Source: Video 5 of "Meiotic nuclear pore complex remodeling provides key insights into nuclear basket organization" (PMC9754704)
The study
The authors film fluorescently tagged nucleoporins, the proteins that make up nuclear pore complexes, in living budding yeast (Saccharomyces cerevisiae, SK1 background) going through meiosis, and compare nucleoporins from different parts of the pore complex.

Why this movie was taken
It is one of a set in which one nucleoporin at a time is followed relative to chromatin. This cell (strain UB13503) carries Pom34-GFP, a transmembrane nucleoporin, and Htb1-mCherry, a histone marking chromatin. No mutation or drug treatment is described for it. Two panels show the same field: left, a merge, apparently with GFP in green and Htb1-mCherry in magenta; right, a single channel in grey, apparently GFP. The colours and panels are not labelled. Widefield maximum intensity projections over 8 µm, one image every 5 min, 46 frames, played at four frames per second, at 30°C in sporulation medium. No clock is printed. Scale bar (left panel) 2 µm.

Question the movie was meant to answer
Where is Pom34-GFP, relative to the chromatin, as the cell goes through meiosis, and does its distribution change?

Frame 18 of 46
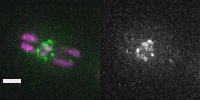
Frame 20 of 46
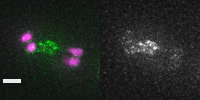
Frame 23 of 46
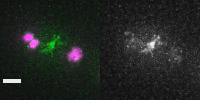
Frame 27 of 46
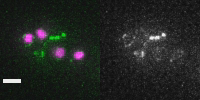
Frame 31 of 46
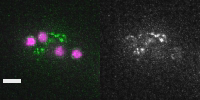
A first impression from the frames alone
A faint Pom34 pool builds at the gamete nuclei within about 20 min of bulk exclusion and then stops growing. Frames show almost no Pom34 at the lobes in frames 15-16, scattered dots by 18-20, patches or outlines around both pairs by 22-23, and partial rings in frames 27-29. The pool then changes little while much brighter remnant Pom34 lies about 1-2 um away. Known: Pom34 is a membrane-ring nucleoporin, and in other yeast work core nucleoporins are mostly left outside gametes. Inference: early onset followed by a plateau fits a short burst of synthesis and insertion, or a small inherited fraction that becomes visible as chromatin rounds up, better than steady leakage from the remnant. The rims may hold membrane-ring protein without complete pores.

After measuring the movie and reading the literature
Some pore protein reaches gamete nuclei early
In the one yeast cell filmed, most of a nuclear pore protein is left outside the new gamete nuclei, but a faint share appears around all four within about half an hour and then stays level; this return was already noted in print, though I found no published time course.

The tests that would decide the mechanism cannot be run here: there is no old-versus-new labelling of Pom34, no ER marker, no untagged control and no second Pom34 movie. What follows is one cell.

When budding yeast makes gametes, most core pore protein is left in a compartment outside the four new nuclei. The reader saw a faint share of Pom34-GFP appear at the gamete nuclei early and then stop growing. That is there. In frames 27-40 all four nuclei exceed cytoplasmic placebo discs, and the two outer nuclei have ring-like profiles in most frames. Against matched controls, the excess climbs from 2 and 6.5 grey levels at frame 15 to about 20 in both pairs at frame 21, then has zero slope to frame 31. The start is nearer frame 16 than 18. It is not histone bleed-through, because chromatin at frame 15 is bright yet almost free of GFP.

Some results went the other way. With the loosest thresholds the left pair declines instead of staying level. A cruder first measure crept upward. The right pair starts above zero and falls late. The four nuclei are not shown to be equal.

The level phase argues against continuing leakage, which is the supported part of the reading. It does not tell new from old protein. The envelope stays continuous until the nuclei separate, and old protein spreading along it until then would look the same (inference). The remnant dims as the rims brighten and total GFP does not rise, which leans towards redistribution, but projection and clipping weaken that. The suggestion of membrane-ring protein without whole pores is not supported: Fig. 2B shows scaffold Nup84 as well as Pom34 on gamete nuclei, reported as colocalizing. Whole pores are not proven either.

The source paper displays the pool. Fig. 1F is this cell, with faint rings at 85 and 120 min; Fig. S7 shows Pom34 around gamete nuclei at 525 min. Fig. S3 tests old versus new protein for Nup2 only. The nearest paper, King 2019, with the same strain, states that some nucleoporins reappear around gamete nuclei 'either by de novo synthesis or return of the pre-existing pool'. A 2020 paper scores the share of Pom34 on nascent nuclei.

So the finding and its two explanations are known. What is left is a rise and a plateau measured in one cell, with the cause untested.

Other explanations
Short burst of new synthesis and insertion: about 30%. Fits the timing; total GFP shows no rise, but slow bleaching could hide one. Tag exchange was done on Nup2 only.
Small inherited amount that only becomes visible as nuclei round up: about 15%. Measured area hardly changes (833 pixels at frame 16, 738 at 21) while mean excess rises from 4.9 to 17; focus is uncontrolled.
Continuing steady leakage: about 5%. Level over frames 22-31 in 2 of 2 pairs; balanced bleaching cannot be excluded, and the first measure did creep up.
Bleed-through, autofluorescence or blur: under 3%.
Separate question, membrane-ring protein without other pore parts: about 10%. SIM shows Nup84 as well as Pom34 dots on gamete nuclei, reported as colocalizing. I did not measure that overlap, and it does not prove complete pores.

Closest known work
PMC6711709 (opened by passages), nearest: includes Pom34-GFP strain UB13503; says most nucleoporins persisted away from chromosomes, but 'some nucleoporins re-appeared around the gamete nuclei, either by de novo synthesis or return of the pre-existing pool'. Same pool, same two explanations. Left as new: only the 5-min time course and plateau, in one cell.
PMC7529410 (opened by passages): scores Pom34-GFP on nascent nuclei; under 50% of total is the wild-type class, 81% of wild-type cells. End state, not timing.
PMC9754704 (source, opened): see above.
PMC13456684 (opened): pore pulse-labelling in yeast; no match for meiosis, spores or gametes.
PMC12934936 (search summary only): pore turnover in fly oocytes.

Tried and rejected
Fixed-mask rim measure: early values raised by remnant halo, later creep upward; replaced by distance-matched controls. Mass balance from remnant to rims: suggestive only. Fractions on gamete nuclei: dropped because of clipping and projection. 'Equal for both pairs' in my earlier wording: withdrawn for single nuclei, since outer and inner nuclei differ. Basket movies were viewed, not quantified. Not runnable here: old/new Pom34 labelling, ER marker, untagged control, translation block, more cells.

